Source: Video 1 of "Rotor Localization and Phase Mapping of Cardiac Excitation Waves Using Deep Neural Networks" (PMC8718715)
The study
The authors record electrical activity on the surface of isolated pig and rabbit hearts with a voltage-sensitive dye, and train neural networks to turn short sequences of these images, or of simulated ones, into phase maps (each pixel's position in its excitation cycle, from -π to π).

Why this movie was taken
It sets a network's output beside a conventionally computed map. It shows the left ventricular surface of an isolated pig heart in ventricular fibrillation, stained with Di-4-ANEPPS. Left: transmembrane voltage, normalised pixel by pixel (yellow depolarised, blue repolarised). Centre: reference phase map ("ground truth"), made with the Hilbert transform, then denoised and smoothed. Right: phase map predicted by the network. In both phase maps colour is cyclic phase; no colour key is given. Areas outside the heart mask are not tissue (black left, flat cyan centre and right). Camera rate was 500 frames per second; playback speed and spatial scale are not stated.

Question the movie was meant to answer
How do the excitation patterns change over time, and where and when do the predicted and reference phase maps agree or differ?

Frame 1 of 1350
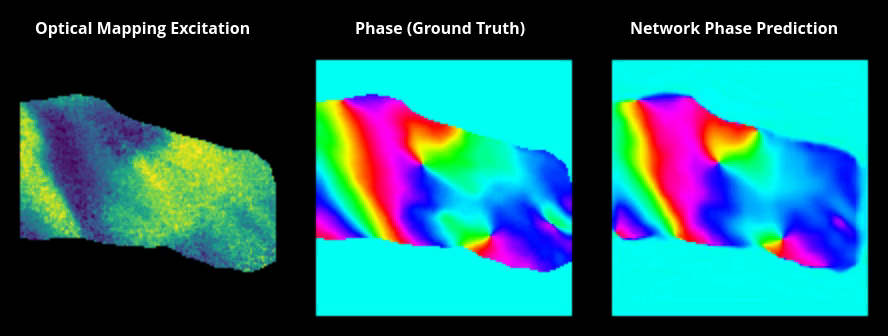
This is the left ventricular wall of an isolated pig heart, a sheet of myocytes coupled by gap junctions. Normally the conduction system triggers one orderly wave per beat: sodium channels fire the upstroke, calcium current holds the plateau, potassium currents repolarise the cell, and refractoriness blocks immediate re-excitation. In fibrillation, waves break and re-enter recovered tissue. Di-4-ANEPPS in the membrane reports these voltage changes; the experiment asks whether a network can recover each site's place in the cycle from short voltage sequences.

The ventricle is already fragmented. A depolarised band at one end has a steep edge against repolarised muscle, probably a wavefront, while the large depolarised region in the middle grades softly into that same muscle, as a repolarising waveback would. Near the upper margin, that region's edge turns from sharp to diffuse around a point where all phases meet: a phase singularity, the likely pivot of a re-entrant wave. A second lies near the lower margin. One frame cannot show that either rotates.

The network places both singularities almost where the reference does. They differ more at the far end, where small phase patches disagree, and in the depolarised area above the lower singularity. The smoothed reference could itself be wrong there.

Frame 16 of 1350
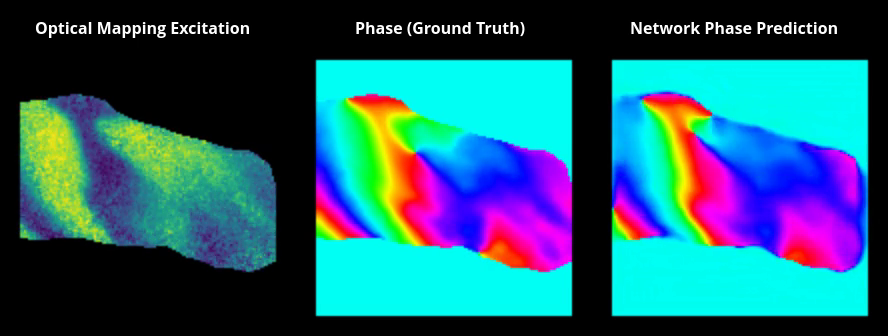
The left ventricle now shows two fronts closing on the same recovered muscle. The band at one end advances behind a steep edge, its sodium-driven upstroke presumably recruiting neighbours through gap junctions, while muscle in its lower corner repolarises and starts another upstroke behind it. Around the upper singularity, excitation invades the previously repolarised margin and curls toward the oncoming band, as the rest of the central region repolarises from its lower side and far end. That supports the pivot idea, but it is only part of a turn; the narrowing excitable gap makes a collision likely.

The lower singularity drifts to the tissue edge and disappears, so it never shows rotation. The network loses it before the reference does. The maps also separate at the upper pivot: the network moves it toward the margin, closer to the wave tip in the voltage signal, while the reference leaves it deeper along the waveback. The smoothed reference may lag here. The far-end disagreement has mostly faded.

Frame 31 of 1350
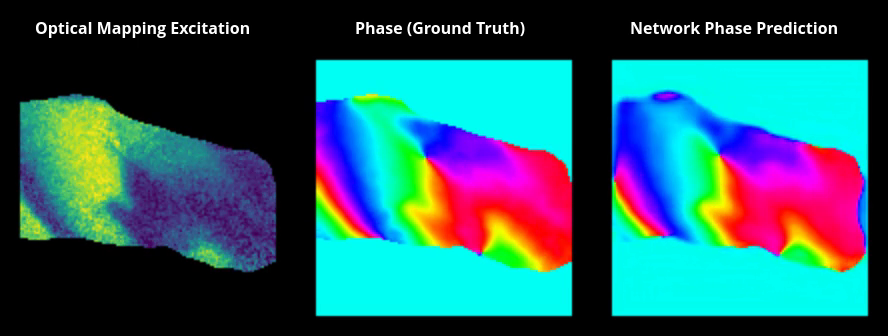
The predicted collision happens: the advancing band meets excitation along the upper margin, and the excitable strip between them closes. Below this junction, the fused front keeps moving into muscle vacated by the repolarising central region. Its upper end meets the remaining waveback, probably because cells there are still refractory, leaving a pivot that shifts toward the far end without completing a turn. A notch deepens lower on the front, so conduction there is probably slower; incompletely recovered sodium channels or local fibre structure could explain it. Separately, muscle at the lower margin depolarises ahead of the front, either from a wave surfacing from deeper layers or one entering from outside the view.

The maps now agree closely on the pivot and the new upstroke. At the top edge, however, the network jumps to a late phase while the reference shows activation. The slowly rising voltage there favours the reference. The network also adds a thin, out-of-phase strip at the far edge.

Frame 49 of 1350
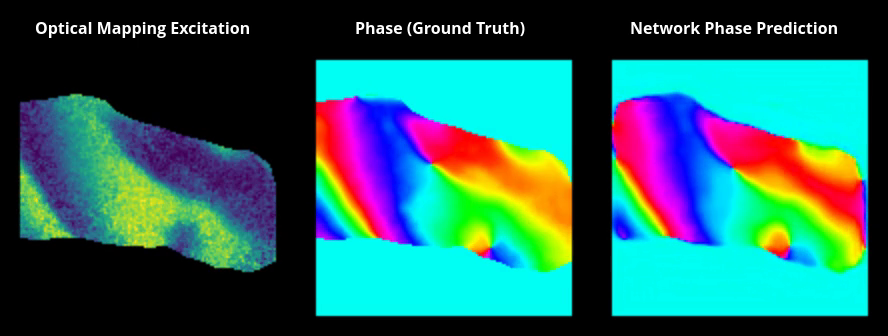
The front swings around the upper pivot: it began facing the far end and now lies obliquely, facing upper-margin muscle that has finished repolarising. This is still only part of a turn, but the margin is now probably excitable enough to continue it. The notch fills, so its muscle was delayed rather than permanently blocked. The lower-margin upstroke spreads up and outward, then fuses with the front, leaving a pocket of unexcited muscle at the margin. The site that fired first is already repolarising beside that pocket, and a singularity sits between them. Residual refractoriness or weak coupling may protect the pocket. Muscle at the far upper margin also starts to depolarise.

The maps agree on both singularities. At the top edge, the network drops its late patch while voltage rises, supporting the reference's earlier reading. Ahead of the front, the reference advances far-end phase more gradually than the network, although voltage there remains low; smoothing may contribute. The network's odd far-edge strip persists.

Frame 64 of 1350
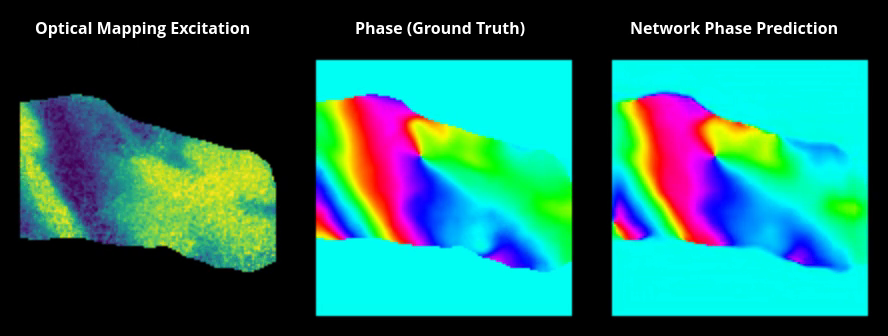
A second wave spreads from the far upper margin, without first connecting to the oblique front, so it probably surfaced from deeper muscle or entered from beyond the view. The two waves meet and fuse, since each finds only depolarised, refractory muscle beyond the other; a small notch at the far edge is the last part still rising. Muscle between them brightens gradually beforehand, perhaps because the dye signal averages a front sloping through the wall. Around the upper pivot, the front now faces the upper margin, extending the turn, but a strip there remains only partly depolarised. The lower pocket excites, ending its singularity: its block was temporary. The site that fired first there keeps repolarising.

Both maps hold the upper pivot and lose the lower singularity, the network slightly earlier. The network's far-edge strip disappears, but it gives the far upper margin a later phase while voltage remains high, favouring the reference. They also differ in the near lower corner.

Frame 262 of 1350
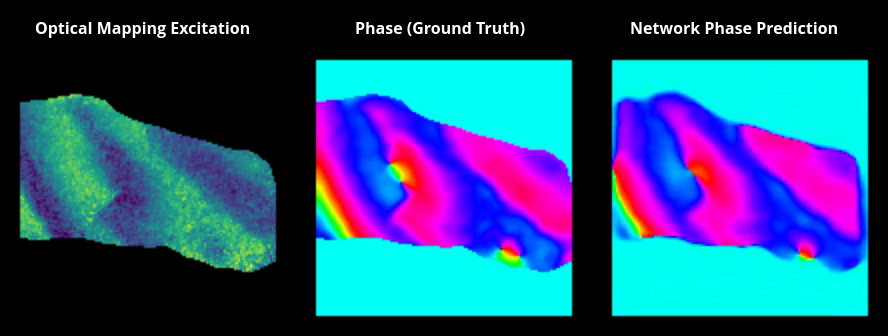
The ventricle is still fibrillating, with wave after wave entering from the near lower corner and sweeping toward the far end, as at frame 64. A source deeper in the wall or outside the view is likelier than any pivot seen here. Near muscle fires about every 58 frames but far upper muscle only about every 80, so roughly one wave in four fails to reach it; it has now repolarised without the fresh upstroke it showed one cycle earlier. The latest wave also stalls, nearer its source. Its lower front stops at a sharp, oblique line while the muscle beyond keeps repolarising, so the wave probably arrived before sodium channels there had recovered. The preceding front was notched near the same place, suggesting weaker coupling or slower recovery. Repolarising bands now cover most of the surface, and only the new corner wave has a long, steep front.

Both maps show the corner wave. The reference bounds the stalled fragment with two singularities of opposite rotation; the network drops both at about frame 253, although the voltage edge is still sharp, which favours the reference. Both also mark a tiny pair at the lower margin, the network first. Voltage supports it: a small pocket there depolarises less than its neighbours.

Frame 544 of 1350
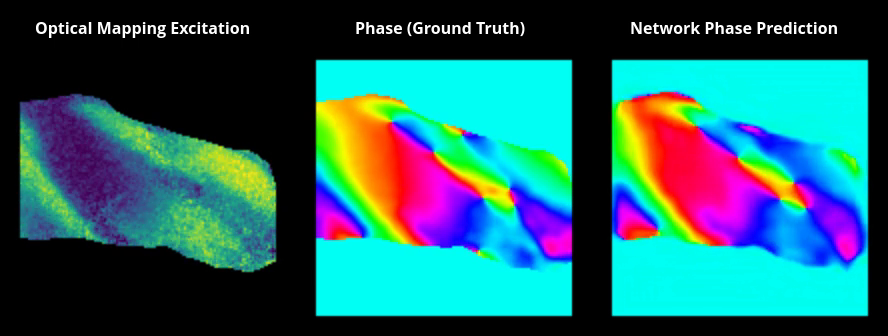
The front stalled at frame 262 sets up circulating excitation in the near half of the ventricle. Its remnant slips between two pivots of opposite rotation, spreads beyond the oblique line and sends an arm upward, around a pocket that excites last. Later corner waves pass through the same gap about every 55 frames, so muscle on the two sides of the line fires far out of step, probably because coupling is weak or recovery slow. Since corner waves keep arriving, the tissue need not be sustaining a figure-of-eight by itself. The lower pivot holds its site for two cycles and recurs later; around frames 490–520 the near-end front still notches there before filling in. By about 460 a pivot turning the other way sits at mid-ventricle. Excitation runs to the far edge and curls back into far upper muscle, extending the turn around it. Upper-margin muscle also fires apart from neighbouring fronts in consecutive cycles, suggesting breakthrough from deeper layers.

Several singularities now line the oblique border between the excited upper strip and recovering muscle; apart from the mid-ventricular one, they more likely mark conduction block than stable rotors. The maps differ more here than anywhere so far. At frame 538 the network reads late phase across strongly depolarised upper and far muscle and drops most singularities, favouring the reference; by 544 most are back. Ahead of the corner wave the reference again runs earlier.

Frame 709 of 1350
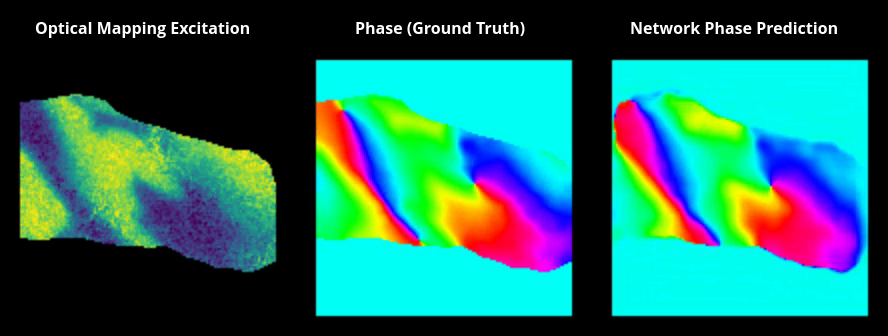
The left ventricle now sustains re-entry: in the latest cycle excitation circles the mid-ventricular pivot once and returns almost to its starting state. It descends the near side, crosses the lower muscle, climbs the far end and runs back along the upper margin into muscle that has just repolarised. The pivot is the mid-ventricular one among frame 544's singularities. It has barely moved and has carried more than two turns since, so that frame's partial turn belonged to a rotor; the others along the border have gone. The returning tongue fuses with an independently advancing near-end wave, however, so incoming waves may help pace the rotor.

Nearer the corner, neighbouring muscle fires out of step across an oblique line, which passes through the site where the earlier lower pivot sat. The corner wave halts there, and the strip beyond excites only as the corner repolarises, apparently reached around the line's upper end. That suggests block or very slow conduction, perhaps from weak coupling or incomplete recovery.

Both maps hold the mid-ventricular pivot in nearly the same place throughout. They differ more at the margins: in the quiescent near upper corner the reference is already closer to activation, whereas along the adjoining upper edge the network reads a later phase.

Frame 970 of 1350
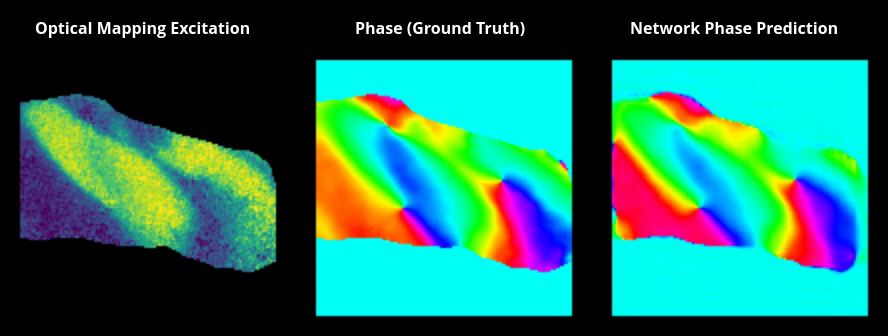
The left ventricle keeps its rotor, but a second pattern now shapes the near half. The far pivot has shifted only slightly toward the far end, and excitation still circles it in the same direction. Between this pivot and the near end, an oval depolarises inside muscle that recovered early, about 10–15 frames after a late-firing strip on the lower margin. It fires slightly before the tissue separating them, so a wave surfacing from deeper layers is possible; slow conduction hidden in that weak-signal gap could also link the two. Oval and strip fuse and expand as a long ellipse, probably stretched by faster conduction along the fibres. A similar ellipse one cycle earlier shows that the sequence repeats.

The near-side wave again halts at the oblique line, and the strip beyond fires late. That keeps a lower singularity almost fixed there since about frame 844 and may help re-excite the centre. Upper-margin muscle repolarises late, so it probably blocks the ellipse temporarily while refractory, creating a brief pair of singularities there.

Both maps hold the far and lower singularities almost identically. The network marks the upper pair about nine frames before the reference, and both lose it just before this frame. In the still-quiescent near muscle, the reference again runs well ahead of the network, except at the extreme lower corner.

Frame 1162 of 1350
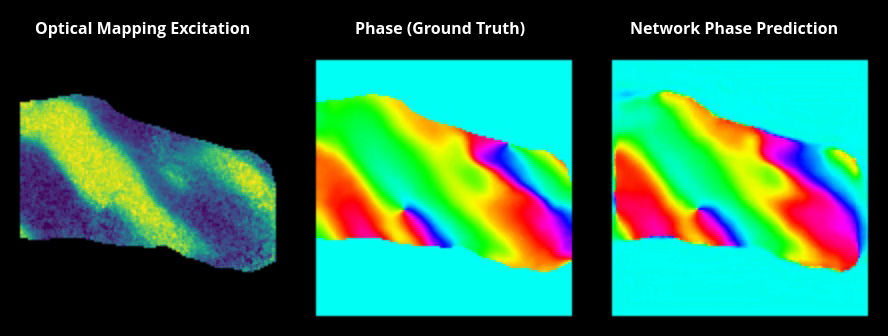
The near half of the ventricle now shows re-entry in its own right, while the far half loses its rotor. Excitation runs down the near side of the oblique line, meets the new corner wave, and passes slowly into the strip beyond. The strip stays depolarised while the muscle around it recovers, then, some 25 frames after firing, sends a narrow tongue back up the centre that widens quickly into the long band. Slow activation and then fast spread suggest weak coupling in the strip and rapid conduction along the fibres. The tissue between strip and centre now fires in sequence, which makes frame 970's isolated breakthrough less necessary, though deep muscle may still contribute.

The far pivot swings out once and returns, then drifts to the far edge as an oval in the far upper muscle fires alone, probably surfacing from below. In the reference, that oval's front carries a singularity of opposite rotation, which meets the old pivot near the far edge at about frame 1156. Both vanish, so the new wave probably ends the rotor by mutual annihilation.

Both maps hold the lower singularity in place and lose the far one, the network a frame or two earlier in the sampled sequence. They drop the upper-margin singularities almost together. The reference again runs ahead in quiescent muscle.

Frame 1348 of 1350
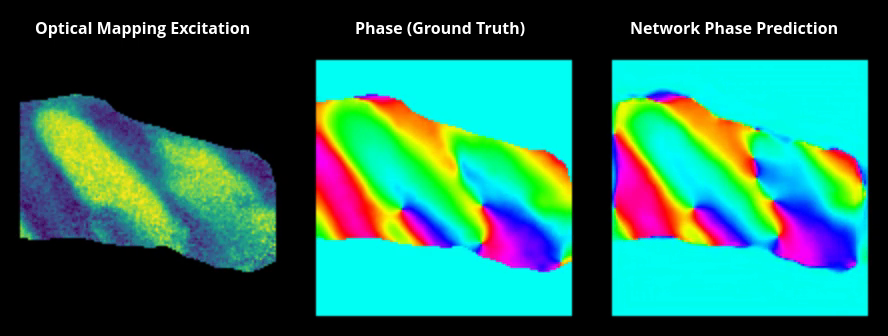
The near half of the ventricle keeps its re-entry, and the far half now organises a second circuit beside it. Near the oblique line, excitation again descends, crosses slowly into the lower strip and climbs back as a narrow tongue that widens into an ellipse, supporting the loop proposed at frame 1162. Beyond the ellipse, activity seems to cross a second oblique border slowly at its lower end, then climbs the far half in a parallel tongue. Muscle ahead of that tongue brightens before they join, so a deep contribution remains possible. The parallel ellipses fit fast conduction along fibres and slow transfer across them. Unlike the near pattern, the far one has not repeated: its muscle was more uniformly depolarised one cycle earlier, and this is only a partial turn.

Both maps place the two lower pivots almost identically. The network marks the far ellipse's upper end as late, with extra phase breaks, although much of it remains depolarised; this favours the reference. Along the quiescent near edge, the reference again runs ahead.

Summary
Fibrillating ventricular muscle needs no pacemaker: sodium-current upstrokes pass between coupled myocytes, refractoriness breaks the fronts, and the broken ends turn into recovered tissue. At first (frames 1–64) the left ventricle showed colliding fronts, temporary block and partial turns. By 262 one corner wave stalled at an oblique line and left two pivots of opposite rotation; waves slipped between them for about two cycles. From about 460 a pivot held mid-ventricle for some 600 frames, roughly nine cycles, with full turns visible around 709. A second pivot with the same sense of rotation settled on the oblique line by 844 and stayed to the end. The mid-ventricular rotor drifted to the far edge and vanished near 1156, probably by meeting an opposite singularity from a new wave; at 1348 another far circuit was forming. Meanwhile the regions came into step. Near muscle first fired about every 58 frames and far upper muscle about every 80, so some waves were blocked between them; late on, both fired about every 64–65. Only if each movie frame is one camera frame are these about 117 and 160 ms converging on 130 ms.

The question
The movie answers both parts. Excitation changes from shifting fronts to long-lived re-entry, first mid-ventricle and then across the near line. The two phase maps differ by 15° on average, and by 11° away from the tissue edge; 88% of tissue agrees within 30°. Of the reference singularities, about 70% have a network partner with the same rotation within 4% of the panel width; long-lived pivots are shared and most misses are small or brief. Disagreement is systematic: in repolarised muscle the reference runs ahead by about 13°, and in depolarised muscle the network by about 9°. It is worst around 529–562, peaking near 30° away from edges at 538, when the network called depolarised muscle late. The network's loss of the fragment at 262 was brief; the pair was back at 265. Voltage favoured the reference in several cases, but the network near the upper pivot at 16. The smoothed reference is not independent truth.

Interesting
1. One site on the oblique line in the near half carried a singularity of one rotation in many frames from about 253 to 515, then of the opposite rotation from 844 to 1348, hardly moving. Because waves from both directions pivot there, a structural cause such as weak coupling or a fibre boundary seems likelier than chance refractoriness. I am confident of the recurrence, unsure of the cause. Conduction-block lines can themselves yield phase singularities [PMC8494009], so the phase maps alone do not prove rotation, but the voltage also circles the site late on. Pacing from both sides at several rates, then histology for fibres, fibrosis and connexin-43, would separate these.

2. Ovals appear and stretch along parallel axes (886–1348). They may be breakthroughs from deep layers, or slow bridges followed by fast conduction along fibres; in the near half the strip always fired first, and by 1162 the tissue between fired in sequence. My confidence is moderate for fibre-guided spread and low for the origin. Plunge electrodes and diffusion-tensor MRI would test both.

3. Longer rest gives larger beats. At six sites, with 17–21 beats each, peak signal rose with the time spent repolarised beforehand (rank correlation 0.64–0.90). In far upper muscle the longest pauses preceded the fullest waves, and a short one preceded the weak beat near 1222. Recovery of sodium channels would fit, and could explain why early waves often failed there. The signal is normalised, so absolute voltage is unknown; restitution pacing with microelectrodes would test it.

